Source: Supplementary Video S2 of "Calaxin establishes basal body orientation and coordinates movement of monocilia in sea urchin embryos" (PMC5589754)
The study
The authors use embryos of the Japanese sea urchin Hemicentrotus pulcherrimus, whose ectodermal cells each carry a single motile cilium. They study how the beating of these cilia and the orientation of the structures at their bases are set up during development, and what calaxin, a calcium sensor protein associated with outer arm dynein, does in this.

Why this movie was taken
It is part of the basic description of normal embryos at different ages. It shows untreated embryos 24 hours post fertilization (given as 10 hours after hatching); a companion movie shows embryos just after hatching (14 hours). Dark-field image, single panel, no fluorescent marker: embryos appear bright on a dark background. The methods describe swimming embryos kept in seawater on a BSA-coated 35-mm dish and filmed through a binocular microscope at 25 °C. The movie plays at real time; frame interval and scale are not stated, and no clock or scale bar is visible in the frames supplied.

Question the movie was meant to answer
How do whole embryos move at this age, in the shape of their paths, their speed and any turning or spinning?

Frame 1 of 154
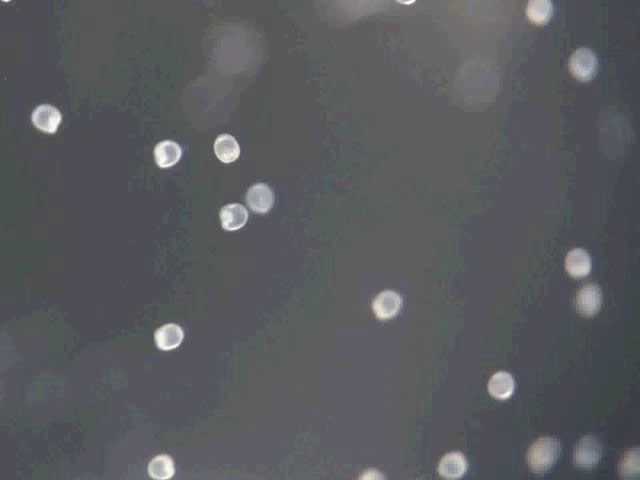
Each embryo here is a hollow, swimming ball of ectodermal cells, and each of those cells drives one motile cilium. Outer arm dyneins help power the beat, and calaxin, bound to them, senses calcium and can modulate it. The basal body and its attached structures set the direction of each stroke. In sea urchin embryos generally, many cilia must stroke in a shared direction for their small forces to add up to thrust; a stroke tilted relative to the animal-vegetal axis also spins the embryo, which usually swims animal pole first. Whole-embryo paths, speed and spin therefore give an indirect readout of ciliary alignment, since individual cilia are not resolved here.

At 24 hours the embryos have probably reached the late mesenchyme blastula or early gastrula stage. The epithelium scatters light as a bright rim around a darker blastocoel, and several embryos carry a brighter mass against one side, clearest in the lower embryo of the touching pair. This is probably the thickened vegetal plate with ingressed mesenchyme, or the beginning of the archenteron, so it may mark the body axis. The masses face different ways, and sharp and blurred embryos lie at different depths, so no common heading is evident. One frame cannot show whether any embryo is moving.

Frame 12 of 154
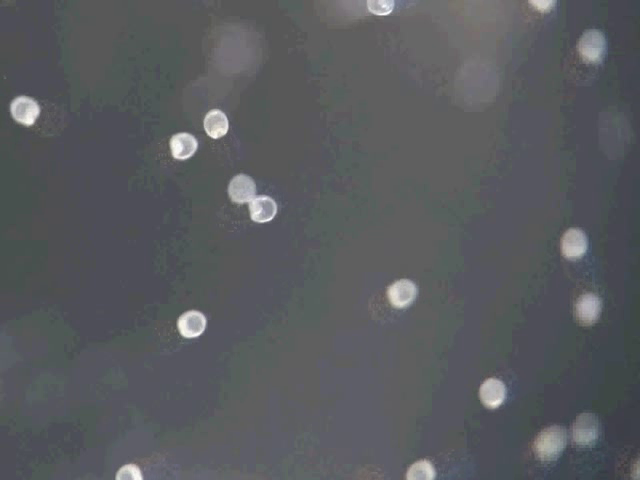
The embryos are swimming under their own ciliary thrust. Neighbours glide in different and even opposite directions, which a shared water current could not produce. Most cover about a third of a body diameter to slightly more than one, at a fairly steady pace along nearly straight paths. Slower ones may be weaker swimmers or be heading partly out of the focal plane.

In several sharply focused embryos the bright mass stays at the rear: the upper-left embryo leaves with its mass trailing, and others heading the opposite way do the same. This supports reading the mass as vegetal and the leading end as animal, and suggests that the cilia's effective strokes share a net direction toward the vegetal pole. Spin about this axis would leave the mass at the rear, so it cannot be judged yet.

The "touching pair" of the first note was not attached: the two embryos overlap in projection and separate without obvious deflection, probably at different depths.

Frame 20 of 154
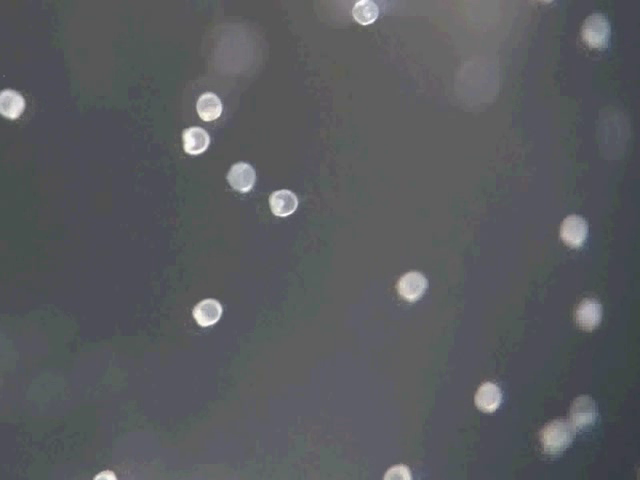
The cilia keep delivering steady forward thrust, and most embryos hold their earlier course at an even pace with no pause or reversal. The faster ones cover about half to four-fifths of a body diameter in these eight frames, much the same rate as before. Steady progress suggests that stroke direction across the ectoderm is stable over this time.

One embryo does turn. The evenly grey member of the former overlapping pair swings its heading by roughly 60° and advances only about 0.4 diameter, so its thrust drives it round a tight curve. It may be following a helix seen at a steep angle, or its ciliary forces may be unbalanced. Its outline also sharpens, so it is probably moving partly in depth. Its former neighbour swims away straight, still trailing its vegetal mass. The pair above them cross courses without visibly deflecting.

The rear position of the mass may not be universal: one slow embryo near the lower right creeps toward its brighter side, perhaps because it is steeply tilted or swimming weakly. Internal outlines shift slightly in some embryos, but too little to demonstrate spin.

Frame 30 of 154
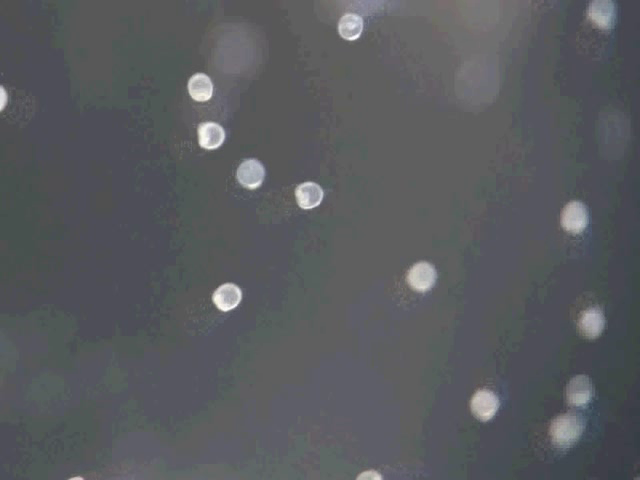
The ectodermal cilia keep propelling most embryos along their established courses, and the difference in speed between embryos persists. The fastest clearly visible ones advance about 0.85 body diameter in ten frames, while the slowest cover only about a third. None stops or reverses its beat visibly.

The evenly grey embryo keeps circling: it turns through roughly 100° in the same sense as before and nets only about 0.3 diameter, curling over the top of a small loop less than one diameter wide. Continuous turning one way is what a helical swimmer would trace if its axis pointed steeply toward or away from the viewer; that would also explain why no vegetal mass shows in profile.

In the leading embryo of the separated pair, the bright mass remains at the rear, as it does in neighbours heading in other directions. This strengthens the case for animal-pole-first swimming. In that embryo the mass also shifts gradually toward one flank while the course barely changes. That could be rolling about the swimming axis, driven by obliquely tilted strokes, but a small change in tilt would look similar.

The slow embryo moving toward its brighter side is a weak exception: its slower-moving neighbours also have a bright lower rim whatever their heading, so dark-field lighting may produce it rather than a vegetal mass.

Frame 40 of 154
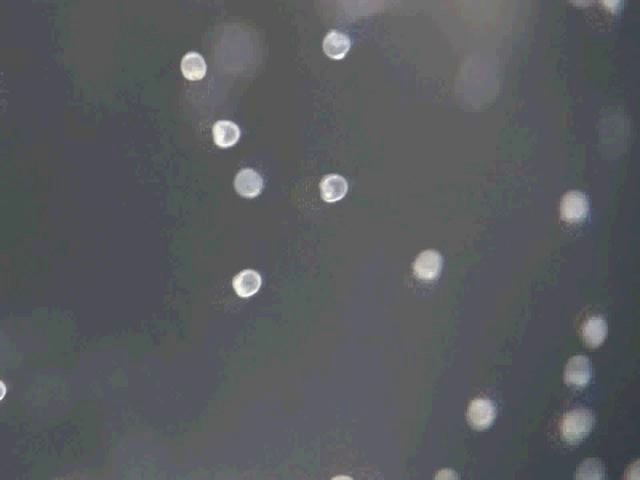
The ciliated ectoderm keeps most embryos on their own courses without any visible stop or reversal. The fast swimmers cover about four-fifths of a body diameter and the slowest about a third, so the speed difference between them persists.

The evenly grey embryo is the exception. It curls through about another 110° and is now heading back nearly opposite to its course around frame 20, netting 0.3 diameter. Its turning keeps one sense, so this is a loop and not a reversal of ciliary beat.

Animal-pole-first swimming gains support from three sharply focused embryos moving toward the same side: each keeps its bright mass at the rear. In one of them the rear also looks flattened, as expected of a thickened vegetal plate shortly before or during early invagination. Another embryo, heading nearly at right angles to these, also trails its bright end.

Roll about the body axis remains unproven. The internal bright patch of the uppermost sharp embryo changes shape and position as it advances, which may reflect rolling or tilting.

The bright lower rim fades in two slow embryos, so lighting direction alone does not explain it; a change in tilt or depth probably contributes.

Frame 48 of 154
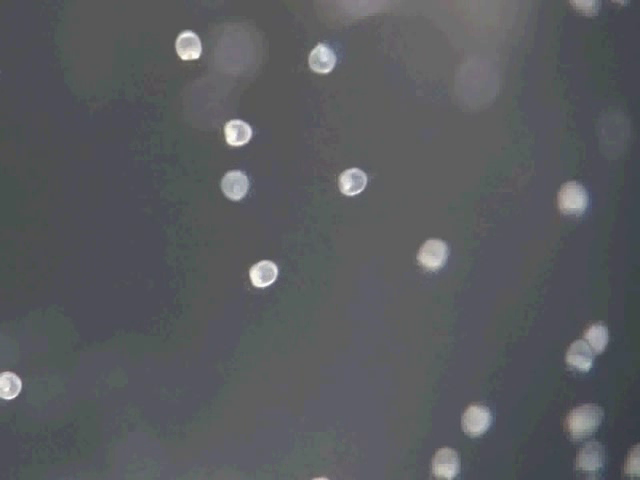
The cilia sustain the same even thrust. The fastest embryos advance about 0.7 body diameter in these eight frames, most on nearly straight courses, so the net stroke direction of each ectoderm remains stable.

The clearest embryos continue to trail their bright masses, including one heading nearly perpendicular to the others. In two embryos swimming the same way, the mass forms a wedge projecting from the rear wall into the blastocoel. This fits clustered mesenchyme or early invagination, though dark-field scatter cannot tell them apart. The wedges shift modestly across the rear, as rolling or wobbling about the swimming axis would produce.

The evenly grey embryo beside them advances only about 0.4 diameter and shows no mass at its rear. Its heading has now swung almost all the way round to where it began, so it has nearly closed one small loop in about 45 frames. It is probably travelling a helix whose axis is steeply tilted to the view, with its vegetal end hidden.

Near the dish's lower right, two embryos with opposed headings now meet or overlap in projection. Neither has visibly turned, so contact is not established.

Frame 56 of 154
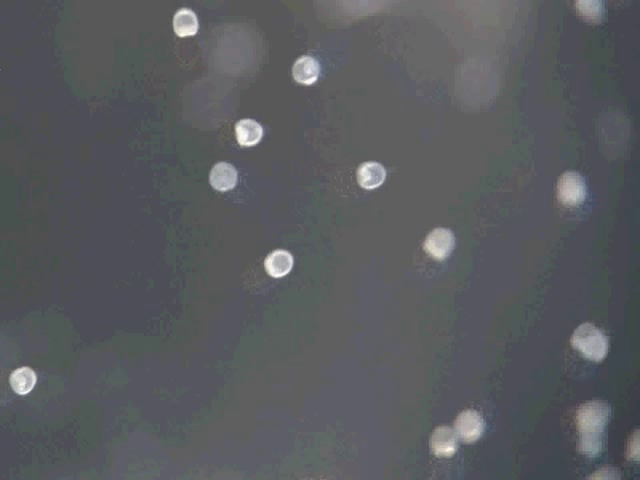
The cilia keep most embryos on course at about the same pace, up to roughly 0.7 of a body diameter. The uppermost sharp embryo now gives a good hint of spin. It swims steadily toward one side while its bright patch moves from one flank, across the trailing half, to a bright crescent near the opposite flank. The heading changes by only about 12°, so this is probably rolling about the swimming axis, as obliquely tilted strokes would cause. A tilt that brings another part of the wall into bright scatter could look similar, and no full turn is seen.

The evenly grey embryo gains 0.45 diameter and begins to curve again, by about 40° in the same sense as before, so its looping looks regular rather than a single swerve.

In the embryos heading the opposite way to the uppermost one, the wedge stays on the rear wall, which again supports animal-pole-first swimming.

The opposed pair near the lower right now almost share one outline, too much overlap for two solid bodies pressing together, so they are passing at different depths. Another pair below them has just converged, without visible deflection yet.

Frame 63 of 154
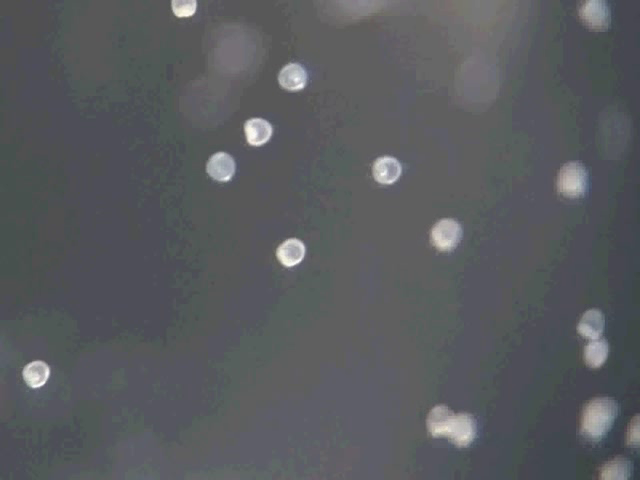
The beating ectoderm carries two embryos cleanly past one another. The opposed pair near the lower right, which almost shared one outline, have come apart on their original headings with no bounce, turn or pause. This confirms that they crossed at different depths, and it gives no sign that their ciliary beat reversed or stalled. The pair at the bottom is now at the same stage, overlapping more deeply as each keeps its own direction.

Elsewhere thrust is unchanged: clear swimmers gain roughly half to two-thirds of a body diameter, while the slower ones gain only about a third. The embryo leaving at the top still trails its flat, bright rear.

The wedge in the rightmost sharp embryo slides across the rear toward the opposite flank and becomes a smaller, more central patch while the heading holds, which is probably rolling or wobbling. The evenly grey embryo curves by another 45° or so into a second loop. It shows a small bright spot at its edge, as it did on this same part of its first loop some 45 frames ago, so the body probably presents the same face once per loop. The spot may be part of the vegetal wall or just its brightest-lit rim.

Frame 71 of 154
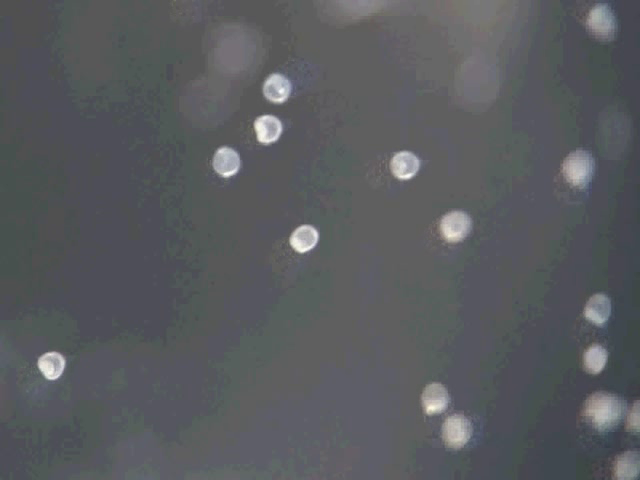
The cilia carry the second overlapping pair apart as cleanly as the first. Near the bottom, the faster embryo gains about four-fifths of a body diameter in a straight line with its bright rim behind, while its partner creeps sideways by only about a fifth. Neither rebounds, so the overlap was again probably a crossing at different depths. Other clear swimmers gain about a third to two-thirds of a diameter at an even pace.

The rightmost sharp embryo adds a hint about polarity. A faint streak projects from its leading edge and moves with it, opposite the trailing bright patch. This is probably the apical tuft, the long cilia that mark the animal pole in sea urchin embryos, although it lies close to the limit of image quality.

In the wedge-bearing embryo of the upper group, the rear outline looks notched beside the bright mass, favouring early invagination of the vegetal plate over mesenchyme alone. Internal patches shift only slightly, so spin remains unproven.

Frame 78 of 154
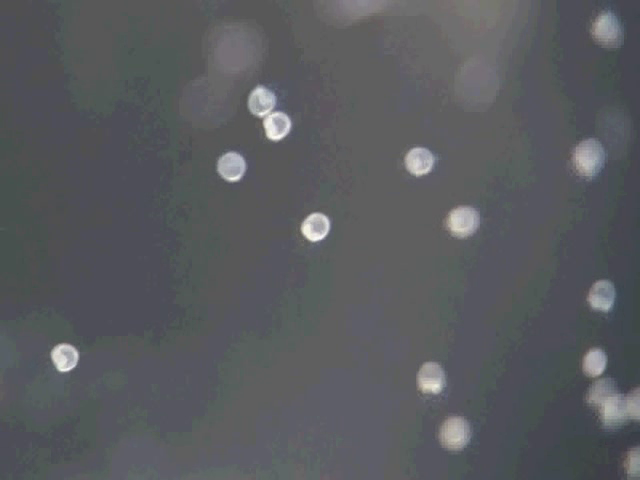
The ectoderm's ciliary thrust now brings two embryos of the upper group, on converging headings, edge to edge. Both stay sharp, so they may lie at similar depths and truly meet, unlike the earlier pairs. Neither has yet slowed or deflected, so contact is unproven.

The upper of the two again shows a patch moving around its wall: bright scatter slides to a crescent on the flank nearest its neighbour, then fades as an inner patch shows, while the heading holds. Rolling is the likeliest cause, but tilt could do the same and no full turn is seen.

The rightmost sharp embryo keeps the faint streak on its leading edge throughout half a diameter of travel, which strengthens the apical-tuft reading. The notch in the wedge-bearing embryo softens, so its visibility probably depends on viewing angle.

Near the lower-right corner, what looked like one large blurred embryo separates into two, another crossing in projection. The faster member of the bottom pair pulls clear at about three-quarters of a diameter.

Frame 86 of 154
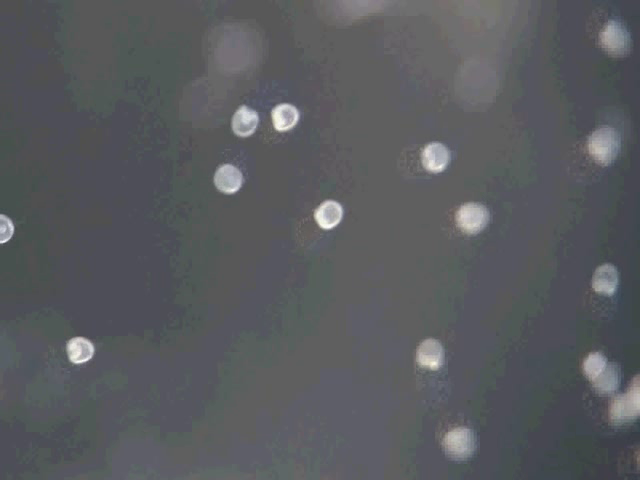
The cilia carry the two edge-to-edge embryos of the upper group past each other, but not without effect. Their outlines touch or slightly overlap, with centres about 0.9 diameter apart, and then separate. The faster one gains about 0.85 of a body diameter on an unchanged line. Its slower partner keeps its pace, gaining about 0.36 diameter, but swings by roughly 20-25° toward the course just vacated by the faster one. A light touch could do this, as could entrainment in the water that the faster embryo's cilia drive backward; the swerve is sharper than this embryo's own gentle weaving. Its beat shows no stall or reversal.

As the faster embryo moves off, its shifting inner patch becomes a wedge on the trailing wall. The vegetal mass has probably come into profile through rolling or wobbling, which again fits animal-pole-first swimming. In the rightmost sharp embryo, bright scatter likewise shifts toward the rear while the heading holds. The faint leading streak there is no longer clear as the embryo blurs, leaving the apical-tuft reading tentative.

An embryo entering on the left shows a bright spot inside its ring-like wall, perhaps its vegetal mass seen nearly end-on.

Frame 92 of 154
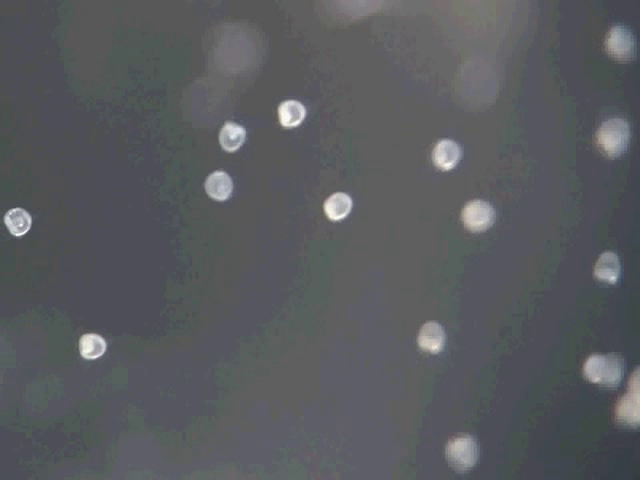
Ciliary thrust still drives most embryos steadily along their courses, each at its own pace. Of the two that passed edge to edge, the faster gains about two-thirds of a body diameter on its line. Its slower partner gains about a quarter and swings back by some 15-20° to nearly its earlier heading. The deflection was therefore brief: once the neighbour had gone, the ectoderm resumed its old direction of thrust. Both still carry the bright mass behind them on nearly opposite headings.

In the faster one, the wedge on the rear wall now shows a bright inner tip reaching toward the blastocoel. This fits early invagination or clustered mesenchyme turning into clearer view; six frames are too few for growth to be the cause.

The embryo entering on the left advances across the focal plane and now shows an elongated internal structure. That weakens my end-on reading, since an embryo swimming along its axis would then barely move sideways; its vegetal mass is probably seen obliquely. Near the right edge, two overlapping blurred embryos slide past each other in opposite directions.

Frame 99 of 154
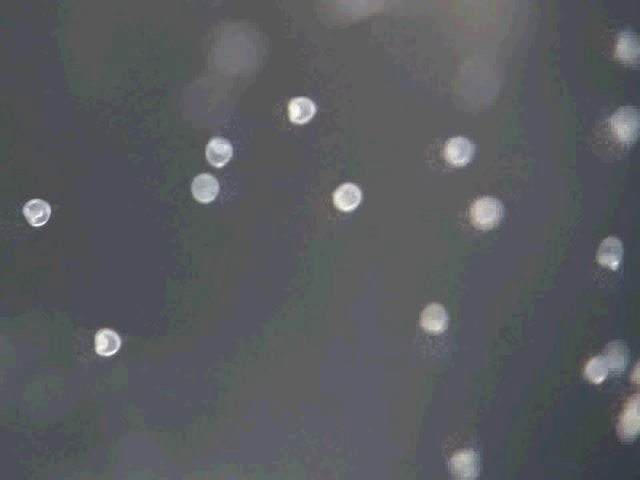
The ectodermal cilia still push most embryos steadily along their lines, so stroke direction remains stable. The embryo that entered on the left gains about 0.7 of a body diameter. Its rear looks flattened, and the elongated structure inside first looks compact and then becomes a bright curved line extending from the rear, while the heading holds. Growth could not do this so quickly; an asymmetric vegetal mass or early archenteron is probably coming into profile as the embryo rolls or tilts. A faint streak beside its leading edge could be an apical tuft, but it is near the limit of visibility.

In the upper group, the faster embryo, its wedge still behind, closes on its slower grey neighbour, gaining about 0.65 diameter against 0.45. The grey embryo is on the flatter limb of its second loop, about to regain its starting heading roughly 50 frames after it last did so. Near the right edge, one member of an overlapping pair moves clear while its partner barely shifts, again favouring a crossing in projection over attachment.

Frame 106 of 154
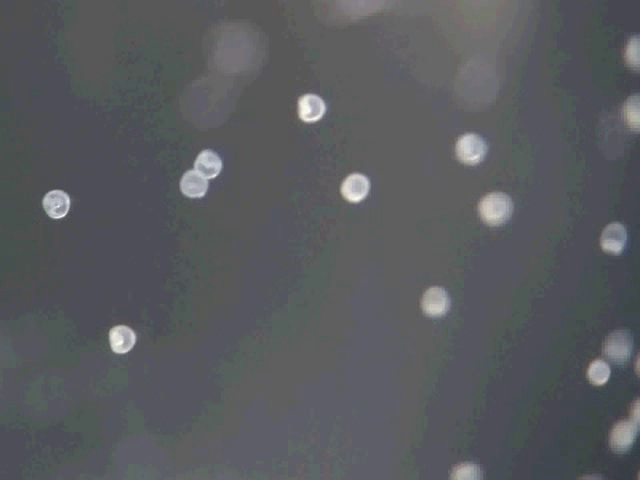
Most embryos hold their courses while the vegetal mass changes appearance in several of them, so thrust stays steady as the bodies probably roll. In the embryo that entered on the left, the curved line from the rear shortens over these seven frames into a small bright hook near the centre, and the outline rounds up, though the embryo still gains about 0.7 of a diameter on its line. An off-axis archenteron or mesenchyme cluster turning out of profile would do this. The appearance and loss of the line within about 14 frames fits rotation better than growth, but no full turn is completed, and wobble remains possible.

The faster embryo of the upper group reaches its grey neighbour, and their outlines now overlap slightly. It advances about 0.6 diameter and the grey one about 0.35, the latter starting to curve again as its earlier loops predict. Neither rebounds, so a crossing at slightly different depths is likelier than collision. The faster one's rear wedge becomes an irregular band across its middle, again suggesting roll or tilt.

Near the right edge, an embryo heading nearly perpendicular to the left-hand swimmers still trails its bright end, supporting animal-pole-first swimming.

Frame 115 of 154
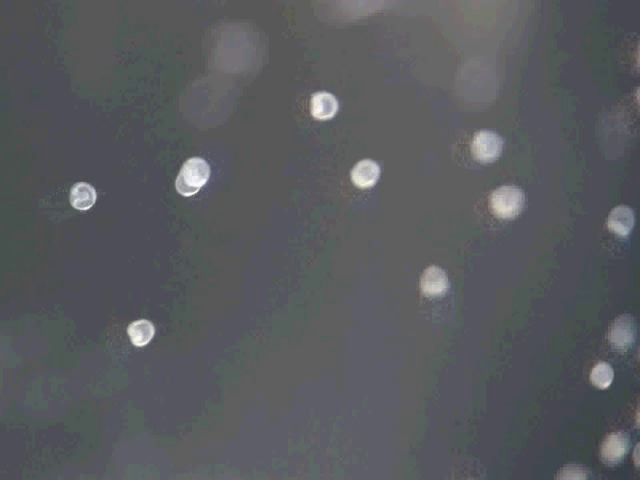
The cilia carry the two overlapping embryos of the upper group through one another's outlines, settling the last note's question: they cross at different depths. Their outlines merge almost completely, which two solid bodies at one level could not do, and a dark-centred embryo then emerges beyond its greyer neighbour. The faster has gained about 0.9 body diameter in a straight line. The grey one nets about 0.4 and turns sharply meanwhile, but it turned in this sense at this stage of both earlier loops, so the crossing need not be the cause.

The embryo that entered on the left gains nearly a diameter on its line. Its internal hook becomes a longer line toward the rear again, which an off-axis vegetal mass or early archenteron rolling back into profile would do. A faint streak ahead of this embryo could be its apical tuft, but compression leaves similar traces behind it.

The lower-left embryo gains about 0.65 diameter and gives the best evidence of spin so far. Its trailing wedge now looks much as it did some 55 frames ago, and roughly halfway between it looked like the mirror image, leaning to the other flank. A half roll followed by a full roll would produce this. Its heading weaves by under 10° either side with nearly the same period, as in shallow helical swimming.

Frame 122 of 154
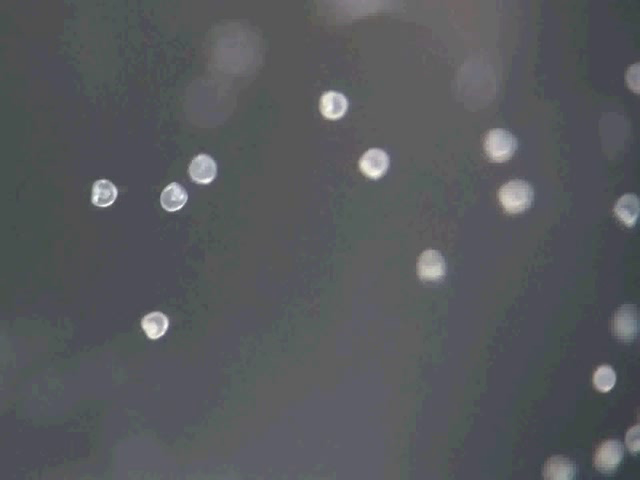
The cilia carry the two embryos of the upper group apart. The faster one gains about 0.65 of a body diameter with its heading unchanged within a few degrees. The grey one nets only about 0.2 because it is rounding the top of a third loop, turning the same way as before. As the faster embryo clears its neighbour, an irregular bright mass shows on its trailing side, extending into the blastocoel. This restores the animal-pole-first reading for an embryo whose mass had lost its clear rear position during the approach.

The embryo that entered on the left advances about 0.7 diameter with its rear visibly flattened. A bright hooked structure reaches inward from that wall, probably the early archenteron or clustered mesenchyme. It looks roughly like the mirror image of the curved line seen near frame 99, as a half roll about the swimming axis would make it, although side-to-side rocking could mirror it too. A faint streak projects ahead of it and moves with it, favouring an apical tuft over a compression trace, though it remains near the limit of visibility.

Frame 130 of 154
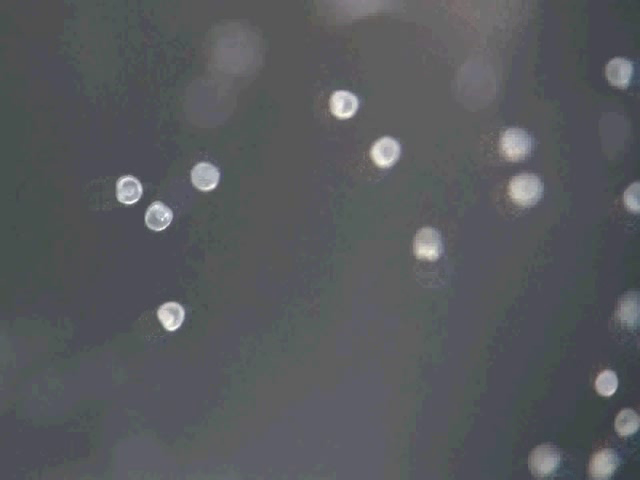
The ectodermal cilia hold both fast swimmers in the upper group on course as they approach to a gap of only about 0.3 body diameter. The embryo that entered on the left and the faster crossing embryo each gain about 0.8 diameter. The grey one nets about a quarter, turning through roughly 90° as it comes down the far side of its third loop. Neither fast embryo slows or turns by more than a few degrees, so any flow from the other's cilia has little visible effect yet.

The left-hand embryo's flattened rear rounds up again, and its hooked mass shrinks to a small central curve, roughly the mirror image of the one near frame 106. A mirrored return after about 24 frames at a nearly steady heading is what half a roll would give, so a full turn would take about twice as long; rocking remains possible. In its neighbour, the irregular mass likewise reduces to small bright spots on the trailing side.

The lower-left embryo still trails its wedge, supporting animal-pole-first swimming. The left-hand embryo's leading streak is no longer clear, so the apical tuft stays tentative; the faint traces behind several embryos are compression, not wakes.

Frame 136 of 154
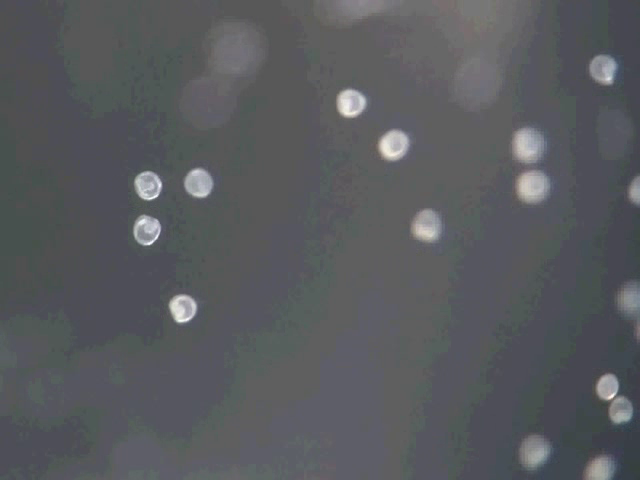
The cilia carry the two fast swimmers past one another, each gaining about 0.6 of a body diameter. They come closest near frame 132, about a quarter of a diameter apart, and the gap then widens. The left-hand embryo's heading bends by about 10° and its neighbour's by about 5°, which may just be their usual gentle weaving; neither slows. The grey neighbour nets about 0.3 diameter, still curving, as it closes its third loop.

The vegetal mass keeps changing its profile in both fast embryos. In the left-hand one, the small central curve briefly looks like a short bar and then opens into a hook again. In its neighbour, the bright spots merge into a curled structure projecting inward from the trailing side, which looks more like an early archenteron than scattered mesenchyme. Rolling probably brings these off-axis structures into view.

The lower-left embryo still trails its mass, and the one at the upper right now shows a bright point at its trailing edge. Near the lower right, one embryo closes almost edge to edge on a slower neighbour, without visible deflection yet.

